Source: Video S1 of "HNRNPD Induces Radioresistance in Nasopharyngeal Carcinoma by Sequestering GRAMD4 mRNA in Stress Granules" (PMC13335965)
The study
The authors work with human nasopharyngeal carcinoma cell lines, including radioresistant derivatives made by fractionated irradiation to a total of 40 Gy. They ask whether stress granules, cytoplasmic assemblies of mRNA and RNA-binding proteins, have a role in the response to radiation.

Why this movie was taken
It follows living cells over time, to complement counts made on fixed cells at single time points. The cells are HK1-R, the radioresistant derivative of HK1, transfected with G3BP1-EGFP and irradiated. Green is G3BP1-EGFP, a tagged stress granule core protein; its brightness also depends on how much each cell expresses. Single panel, one green channel, no nuclear stain, no label, clock or scale bar in the frames shown. The file has about 244 frames. Frame interval, total duration, time after irradiation and scale are not given in the text available; the dose is probably 6 Gy, but this is not stated outright for the movie.

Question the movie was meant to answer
How is G3BP1-EGFP distributed in individual irradiated cells, and does that distribution change over time?

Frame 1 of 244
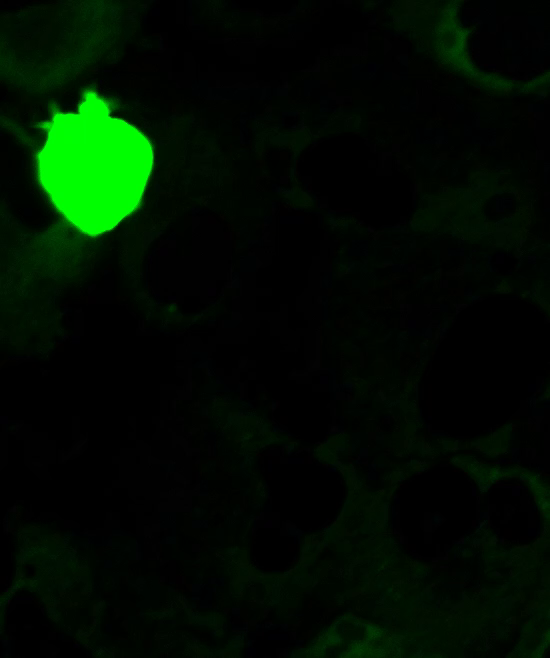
G3BP1 is a cytoplasmic RNA-binding protein that normally lies dispersed among translating mRNAs. In other cells, when stress blocks translation initiation, often through eIF2α phosphorylation, ribosomes run off and the exposed mRNA binds G3BP1 dimers, which condense with it into stress granules. The granules usually dissolve once translation resumes. High G3BP1 expression can itself seed granules, so expression level matters here. The experiment asks whether these irradiated radioresistant HK1-R cells keep G3BP1 dispersed or gather it into granules, and when.

At this moment most cells hold G3BP1-EGFP diffusely and at low levels. It fills the cytoplasm faintly and leaves large dark ovals that are most likely nuclei, from which G3BP1 is largely excluded. Some dark spaces are paired or lobed, which could mean misshapen or multiple nuclei, or vacuoles; without a nuclear stain I can't tell. One dim cell has a small focus beside its nucleus, a possible granule, but a single spot is weak evidence.

One cell expresses far more reporter and is compact, with short protrusions. It may be rounding up, detaching or dying, but its signal is saturated, so any granules inside would be hidden. Widespread granule assembly is not evident yet.

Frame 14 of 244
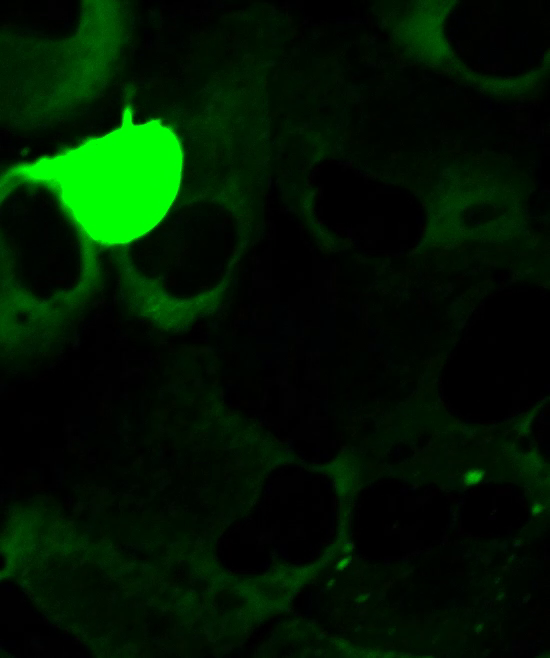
A cell at the lower right, around the paired dark ovals that are probably nuclei, is now gathering G3BP1 into what look like stress granules. Faint cytoplasmic specks appeared first, then brightened and enlarged, leaving a few large foci beside the nuclei and smaller ones scattered farther out. This fits condensates nucleating and then growing by recruiting G3BP1–mRNA complexes or by fusing, though I can't trace individual mergers. Cytoplasm around them stays dim, while neighbours with brighter diffuse reporter have no clear foci. Expression level alone therefore explains this poorly; a cell-specific translation block is plausible, but not shown.

Diffuse G3BP1-EGFP rises gradually in most cells, probably as the transfected reporter accumulates, although a focus shift could contribute. The single early focus beside another nucleus soon vanished; that cytoplasm is now brighter and only finely grainy.

The saturated cell has drawn out a long process, so active shape change now makes imminent death less likely.

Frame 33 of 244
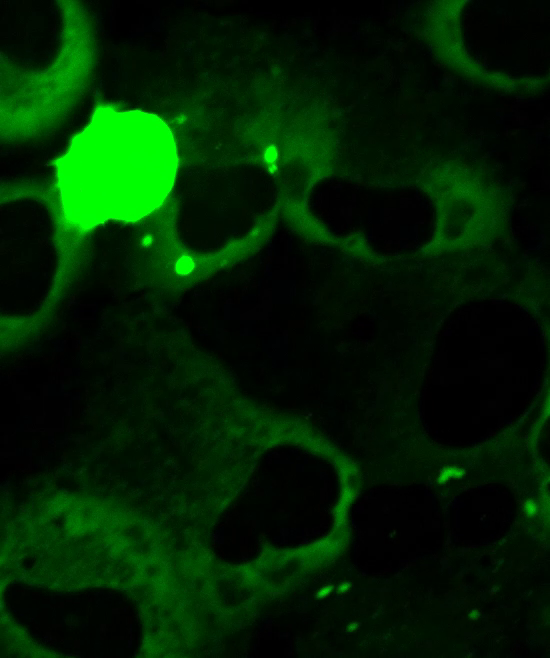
A second cell, the one beside the saturated cell, has now switched from dispersed to condensed G3BP1. Its grainy perinuclear cytoplasm first produced several small foci on one side of the nucleus, which shifted about and gave way to one much brighter body. A burst of fine foci then appeared on the other side of the nucleus, and these too gave way to a few large, rounded bodies close to the nucleus. Many small foci becoming few large ones suggests coarsening, probably by fusion or by exchange of material between condensates, although some may simply have dissolved or left focus.

The first granule-forming cell keeps its large foci, some now elongated or irregular as if granules were clustering, while its fine scattered specks are sparser. Assembly is therefore asynchronous and lasts across this interval. Several neighbours grow brighter yet stay diffuse, which again argues against reporter level alone as the trigger.

The saturated cell has withdrawn its long process and rounded up with a ragged, changing edge, so detachment or death should be considered open again.

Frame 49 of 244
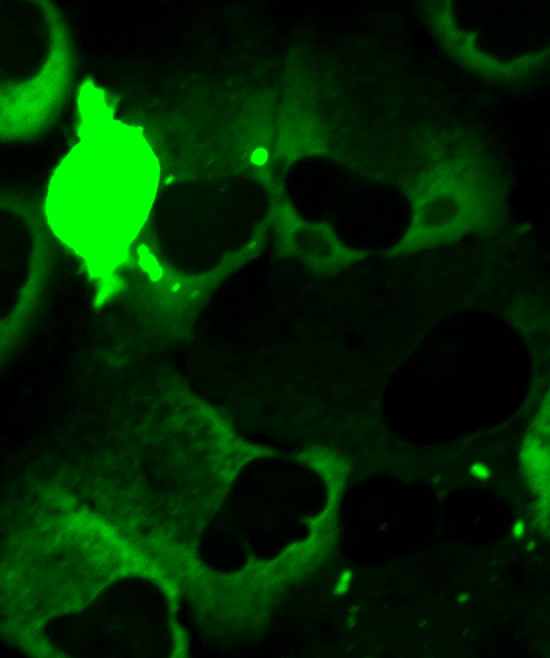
G3BP1 granules in the second cell are now coarsening by contact. Below its nucleus, a small and a large body move together, touch, and become one elongated, lumpy body lodged between the nucleus and the saturated neighbour. Above the nucleus, a large focus and its small satellite become a single, nearly round one. This strengthens the earlier fusion idea, since rounding suggests liquid-like material, although the satellite could instead have dissolved or left focus. The lumpy body may be incompletely fused, or squeezed by the crowded cytoplasm. Small foci reappear nearby, so granules may still be nucleating.

The first cell also keeps its granules. Its irregular body above the nuclei compacts and a neighbouring pair joins, so I see no sign of recovery there. Other cells, including brighter ones, remain diffuse, so the response stays cell-specific.

The saturated cell now extends ragged processes from opposite ends. This renewed shape change argues against it being already dead, but not against a later death.

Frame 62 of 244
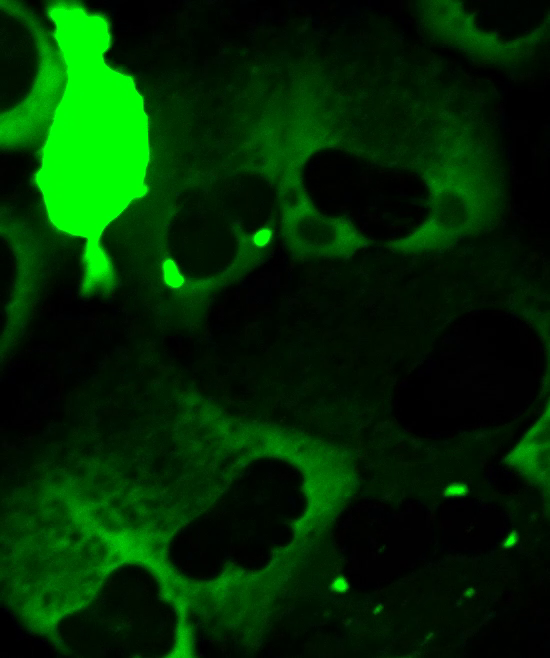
The second cell is consolidating its G3BP1 into two large perinuclear granules. Its lower body absorbs or outlasts the small foci beside it, compacts almost to a sphere, then lengthens again along the nucleus. That reversible shape change fits soft material deformed by moving cytoplasm, and makes incomplete fusion a weaker explanation for its earlier lumpiness. The upper granule slides around the nucleus without dispersing. Meanwhile the nucleus develops a notch that deepens into two apparent lobes. The notch opens before the granule reaches that side, so the granule is unlikely to have caused it; cytoskeletal force or a pre-existing nuclear defect is possible.

The first cell keeps its main granules too, one now flattened against a nucleus, while some small specks persist. Neither cell shows recovery. The brighter neighbour with the scalloped nucleus stays free of clear foci; its cytoplasm looks increasingly meshlike, probably where organelles exclude G3BP1.

The saturated cell elongates between a broad process and a frayed tail, so it remains actively motile.

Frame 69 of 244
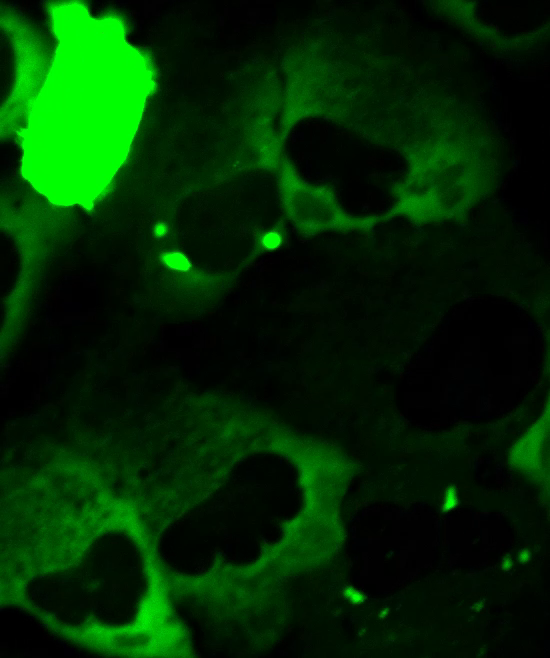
The second cell keeps its G3BP1 condensed and gains a third sizeable granule. This one shows up abruptly between the nucleus and the saturated neighbour, already bright, so it more likely drifted into focus than grew there from dispersed protein. It then stays close to the lower granule without joining it: proximity alone does not ensure fusion. The lower granule keeps changing shape, while the other large one rounds up, again consistent with soft condensates.

The nuclear notch noted earlier persists, and the rounded granule now sits beside its mouth. A second fold, which had briefly met the notch from the opposite side and made the nucleus look two-lobed, smooths out within a few frames. One indentation is therefore lasting and the other transient; the granule may be settling into a groove that was already there.

In the first cell, the granule above the nuclei stretches away from the nuclear edge after a small focus appears beside it, suggesting joining. The granule at the far side becomes a pair, through splitting or a second granule arriving. Remodelling therefore runs both ways, without net dissolution.

Brighter neighbours remain diffuse. The saturated cell thins and withdraws its tail while its body shifts the opposite way, consistent with rear retraction during migration.

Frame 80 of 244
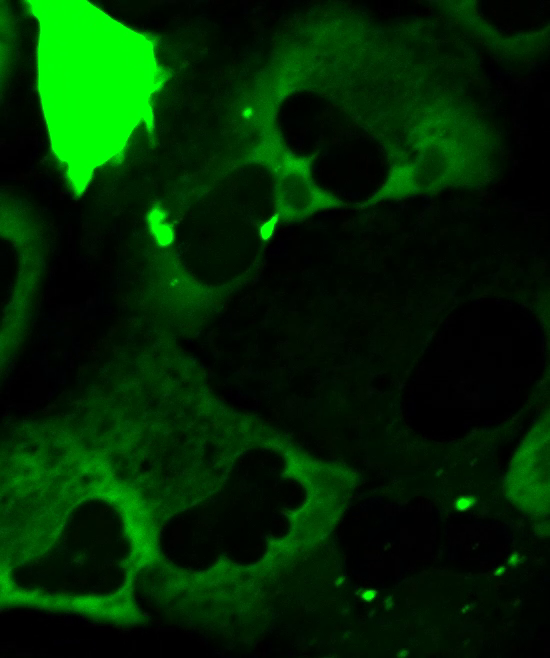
The second cell's G3BP1 granules are now coalescing: the lower granule slides up the nuclear edge, becomes lumpy and meets the smaller one, forming a single bent body. The two that had stayed apart were therefore delayed rather than unable to join. The merged body remains knobbly, so fusion may be incomplete or relaxation slow, which tempers my liquid-like reading; stacking in depth is also possible. The granule across the nucleus is drawn into a teardrop, probably by local cytoplasmic forces. Small foci appear below the nucleus and near the border with the brighter upper neighbour, though the latter's owner is unclear.

In the first cell, the granule above the nuclei rounds up, while the far-side pair is briefly drawn into a thin streak before separating into foci again. Additional specks suggest continuing nucleation or material entering focus, with no net recovery.

Brighter neighbours still lack clear granules, although one nucleus becomes more deeply scalloped. The saturated cell extends a new pointed process, so it remains active.

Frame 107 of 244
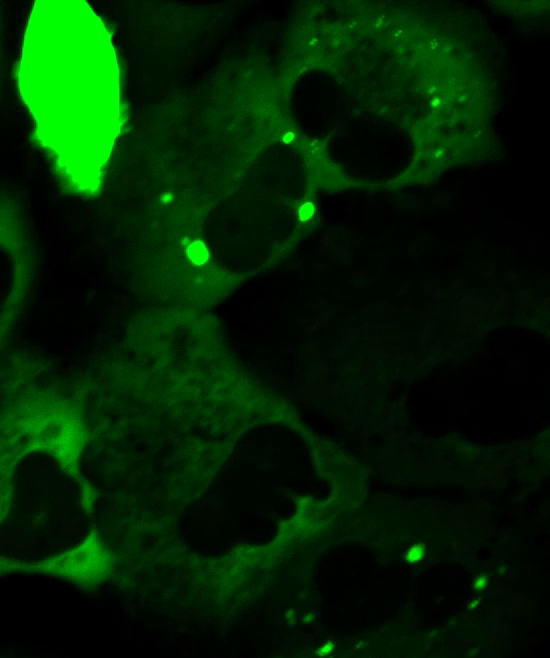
A third cell, the brighter neighbour above the second cell, now starts condensing G3BP1. Isolated specks appear in its outer cytoplasm, then multiply into many fine foci, a few of which brighten. This resembles the early stage of the first two cells, so onset is staggered rather than confined to dim cells. Small dark vacuole-like spaces also become prominent there, while the two grey round bodies flanking its nucleus disappear from view. Whether either relates to granule assembly is unknown.

In the second cell, the bent, knobbly granule smooths into an ovoid and then nearly a sphere. It was therefore probably relaxing slowly after fusion, which restores the liquid-like reading I had tempered. The focus of unclear ownership reaches this cell's nuclear edge, so it probably belongs here. Another focus, first seen beside the saturated cell, drifts toward the large granule without joining it.

The first cell keeps rearranging its granules without recovery. The scalloped nucleus loses several indentations, so its lobing is partly reversible; that cell stays diffuse. The saturated cell becomes spindle-shaped.

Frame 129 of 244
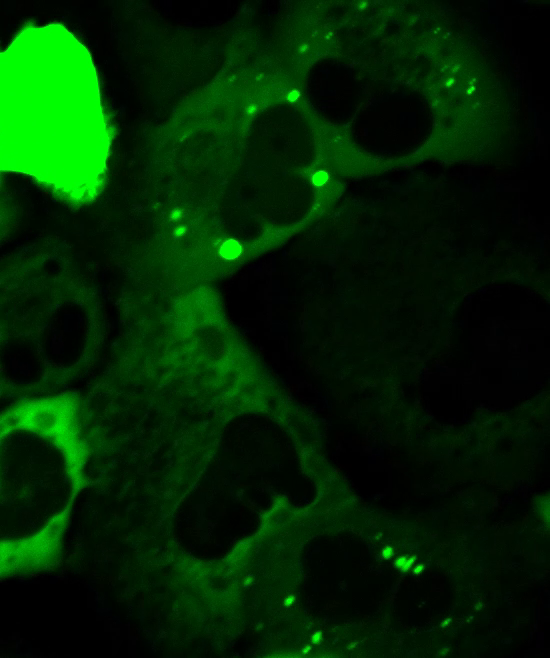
The second cell now holds its G3BP1 in mature, rounded granules while still seeding new ones. The large lower granule is briefly drawn out as small foci flank it, then rounds again into a near-sphere, and the granule across the nucleus also becomes round, supporting soft, liquid-like material. A small satellite separates from the large granule and pairs with the drifting focus without merging, so encounters do not always end in fusion. New foci brighten above the nucleus. The nucleus indents beside one granule, but also where no granule is visible, so granule pressure cannot explain every notch.

The third cell keeps many fine foci and has not coarsened into a few large bodies, unlike the second cell at its onset; less condensed material or slower encounters could explain this. In the first cell, granules gather into a lumpy row between the nuclei, clustering without rounding into one.

A newly entering cell, with two probable nuclei, is diffuse, as are the scalloped and bright neighbours. The saturated cell broadens, its frayed edge still active.

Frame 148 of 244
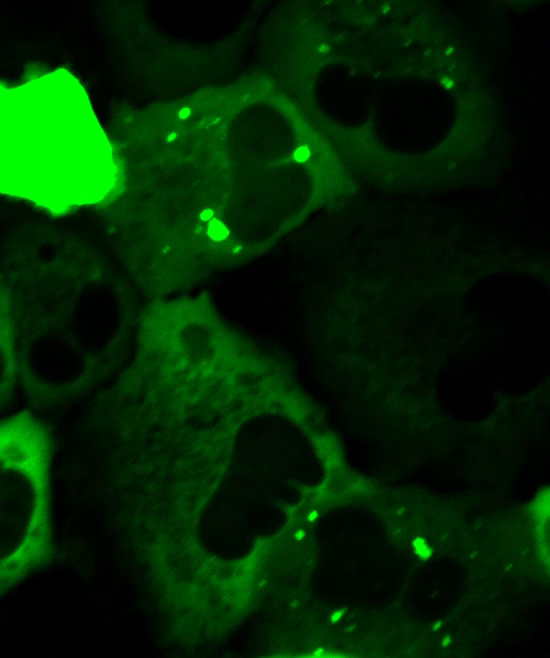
The second cell's G3BP1 granules are joining selectively. The two satellites that had paired without merging become one rounded focus, so their fusion was only delayed. That focus then docks on the large granule. Together they form a lumpy, changing body for a while, but end as a small round focus and a larger angular one with a narrow gap between them. Contact probably held them without full mixing, perhaps because of a stiffer surface or cytoplasmic pulling, though overlap in depth could mimic docking. Foci above the nucleus brighten, so condensation continues.

In the first cell, the row between the nuclei goes from several granules to two, then one irregular body, so that clustering was a step toward coarsening. The third cell now shows fewer fine foci, with one brighter at the nuclear edge; this may be early coarsening, or loss from focus.

The scalloped cell brightens and stays diffuse despite deepening nuclear clefts, so neither nuclear deformation nor reporter level alone predicts granules.

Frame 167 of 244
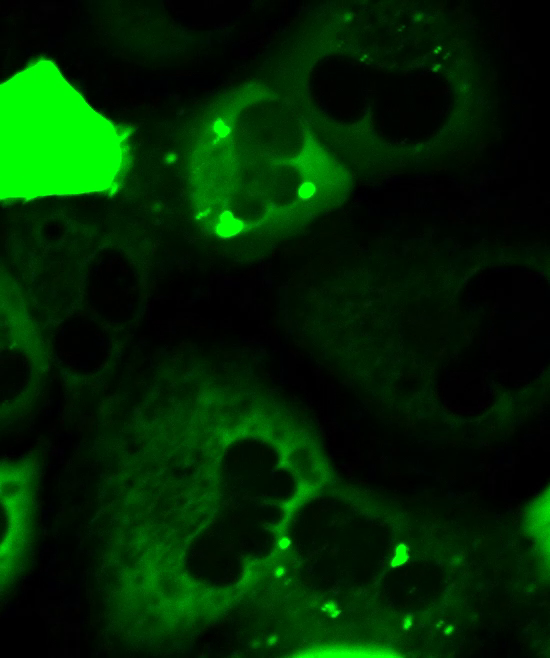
The second cell is pulling in around its nucleus, carrying most of its G3BP1 granules with it. Its broad cytoplasm beside the saturated cell fades over the later part of the interval, while a compact perinuclear region brightens, probably because cytoplasm thickens there. A few foci remain in the dim area, so a thin sheet of the cell may still lie there; a focus change could exaggerate the retraction. Its nucleus goes from two apparent lobes to at least three, consistent with contractile or crowding forces. Incipient rounding or death is possible, but neither is established.

Crowding may also bring granules together: foci above the nucleus gather into a lumpy cluster, and the large lower body rejoins its satellite, regains smaller neighbours, and ends lobed. Condensation persists without recovery.

The third cell still has only fine foci and loses its brighter one, weakening my early-coarsening reading. The first keeps its granules. The scalloped cell abruptly withdraws its upper tip and deepens its nuclear clefts, yet stays diffuse.

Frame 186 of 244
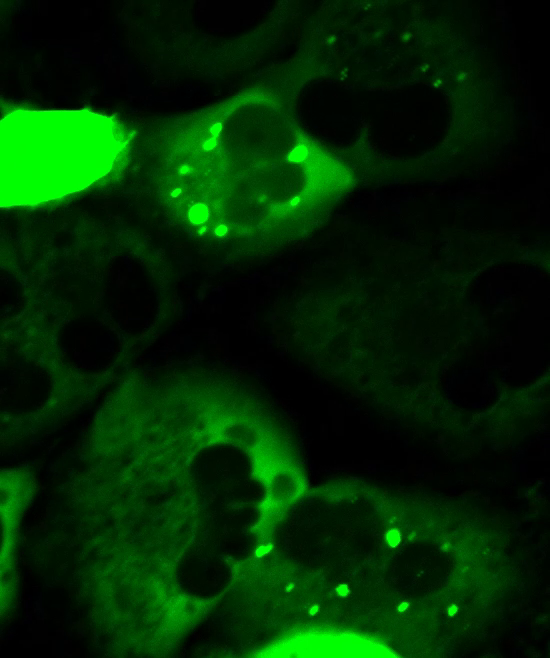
The second cell is resolving its crowded G3BP1 condensates into separate, rounded granules. The lobed lower body stretches, absorbs or loses some small neighbours, then releases a satellite and rounds into a near-sphere. The cluster above the nucleus first compacts into one ovoid, then becomes a touching pair again. Contact is thus partly reversible: some neighbours probably dock without mixing, although overlap in depth could look the same. More discrete foci than before argue against recovery. The cell's cytoplasm extends back and its nucleus looks less lobed, weakening my rounding-or-death reading.

In the first cell, the stretched granule between the nuclei relaxes to near-round, consistent with slow fusion. Its dispersed reporter more than doubles meanwhile, so its granules coexist with a growing soluble pool; thickening could contribute.

A fourth cell, pressed against the diffuse two-nucleus cell and two to three times brighter at first, now has fine foci around its own nucleus while its cytoplasm dims. The third cell's foci stay fine. In the scalloped cell, still diffuse, a second round body that partly excludes G3BP1 joins the one already beside the nucleus; they could be micronuclei or vacuoles. A second strongly expressing, saturated cell spreads in below the first.

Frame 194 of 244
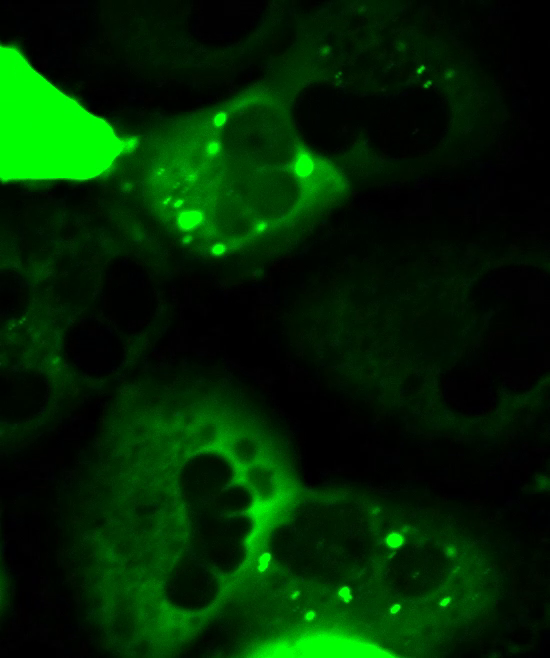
The second cell's G3BP1 granules are exchanging partners without net dissolution. The large near-sphere picks up a neighbour and stays broad and knobbly, so that merger has not relaxed. The pair above the nucleus briefly touches, then moves well apart along the nuclear edge, and the lower pair also joins and separates. This strengthens the idea of docking without mixing. Foci near the saturated cell give way to finer specks, through fragmentation, partial dissolution or new nucleation; paired specks may be one moving granule captured twice.

The first cell's granule beside the scalloped neighbour likewise splits, rejoins and ends lobed. The third cell's foci remain fine.

The fourth cell keeps its fine specks, strengthening that onset. Its diffuse reporter has faded nearly to the level of the two-nucleus cell beside it, so their shared border is hard to see and their nuclei could be mistaken for those of one cell. The scalloped cell stays diffuse while more round, partly G3BP1-excluding bodies appear beside its nucleus; they could be micronuclei, vacuoles or nuclear lobes cut at another depth. The saturated cell tapers toward the second cell, so it remains motile.

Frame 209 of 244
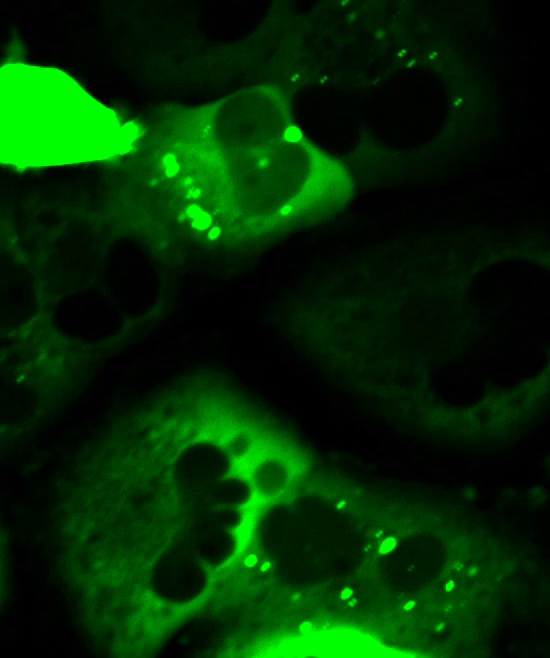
The second cell is gathering its G3BP1 granules into a band of cytoplasm on the side facing the saturated cell. The two foci beside its upper nuclear lobe meet, part and meet again, travel together away from the nucleus as one ovoid body, then look two-lobed at the end, so they may be docked rather than mixed. The large lower granule first rounds up, relaxing the unfinished merger I noted, then grows lumpy as small foci crowd in and a lower one comes to touch it without blending. Active transport or converging cytoplasmic flow could be collecting them. Across the nucleus, the other large granule stretches into a dumbbell and pinches off a small focus, which moves inward along the nuclear cleft while the parent shrinks. This is the clearest sign so far that a granule can shed a fragment.

The first cell's granule next to the scalloped neighbour divides and ends as two separate foci. The third cell's foci remain fine. Specks persist in the fourth cell. The scalloped cell stays diffuse; its round bodies join and re-form quickly, slightly favouring vacuoles over micronuclei.

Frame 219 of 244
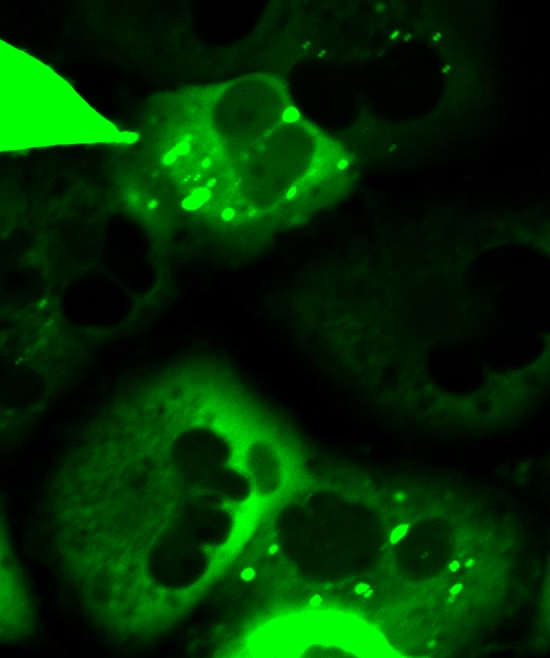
The second cell keeps remodelling its G3BP1 granules rather than dissolving them. The two-lobed body nearest the saturated cell comes fully apart, then its halves meet again and form an elongated body, so this contact is reversible. The large lower granule takes up or outlasts its small neighbours, smooths to an ovoid, then stretches sideways, while the focus that had touched it moves away. Fine foci multiply between these bodies, suggesting new nucleation or fragmentation. The cell also pushes out a ragged lower margin and its cytoplasm spreads, further weakening the rounding-or-death reading; this spreading may be pulling on the granules.

In the first cell, the granule between the nuclei is drawn into a teardrop, and the divided pair moves farther apart. The third cell's foci stay fine.

The scalloped cell, still diffuse, joins its two round bodies into one oval that persists, further favouring vacuoles, although connected nuclear lobes remain possible. The saturated cell narrows its frayed end into a smooth, thin tip.

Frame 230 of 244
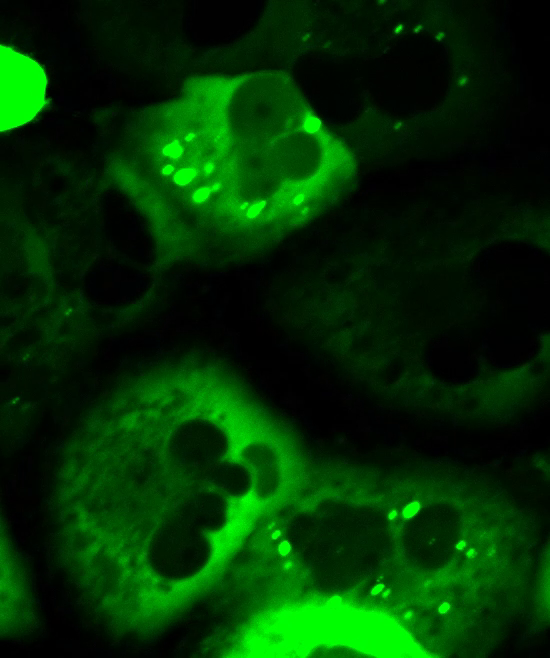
The second cell is clearing much of its fine G3BP1 speckle and holding the protein in fewer, rounder granules, probably because larger bodies absorb the specks, although dissolution or focus loss could contribute. The elongated body nearest the saturated cell separates again, then its parts rejoin into one lumpy mass. The large lower granule first rounds up, then two large bodies abruptly lie in its place, through splitting or a neighbour rising into focus. The cytoplasm brightens and the nucleus shows a third lobe late on, perhaps as the cell contracts or thickens; granules persist, so there is no recovery.

In the first cell, the teardrop relaxes to an ovoid while a small focus docks beside it unmerged. The divided pair near the scalloped cell rejoins, then breaks into a short chain, so this contact is reversible too. Its dispersed reporter keeps rising around the granules.

The third cell's foci stay fine, as do the fourth cell's specks. The scalloped cell remains diffuse, its persistent oval now curving around a nuclear lobe. The saturated cell's thin tip frays, then retracts quickly.

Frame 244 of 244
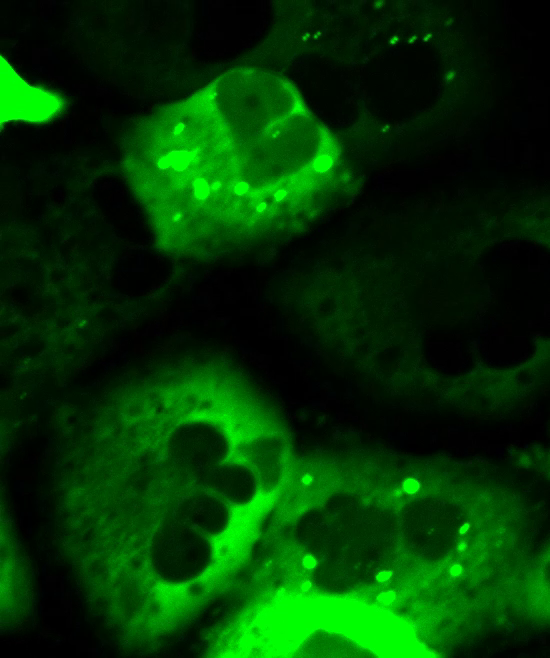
The second cell ends the movie with G3BP1 still condensed: its granules merge and rearrange without dissolving. The two large bodies facing the saturated cell touch, form a bent body, compact, then turn lumpy and irregular, so mixing again looks incomplete. The granule below the nucleus gives way to two rounder ones. The cell draws in and brightens, but its nucleus returns from three apparent lobes to two, so the extra lobe was transient; a small focus now sits in the cleft, probably in a cytoplasmic fold.

In the first cell, the granule between the nuclei becomes round as its docked satellite fades or is absorbed. The chain beside the scalloped neighbour resolves into fewer, separate foci.

The third and fourth cells keep only fine specks. The third now shows about six foci, against about eighteen soon after onset, and its diffuse reporter has fallen by more than half. Partial dissolution is possible, but so are thinning, focus change and cytoplasm leaving the field. The scalloped cell stays diffuse, its oval now angular, suggesting a deformable compartment. The saturated cell re-extends a process.

Granule formation was therefore asynchronous and cell-specific, and it persisted in the first two cells. Without an unirradiated control, this movie cannot attribute it to radiation.

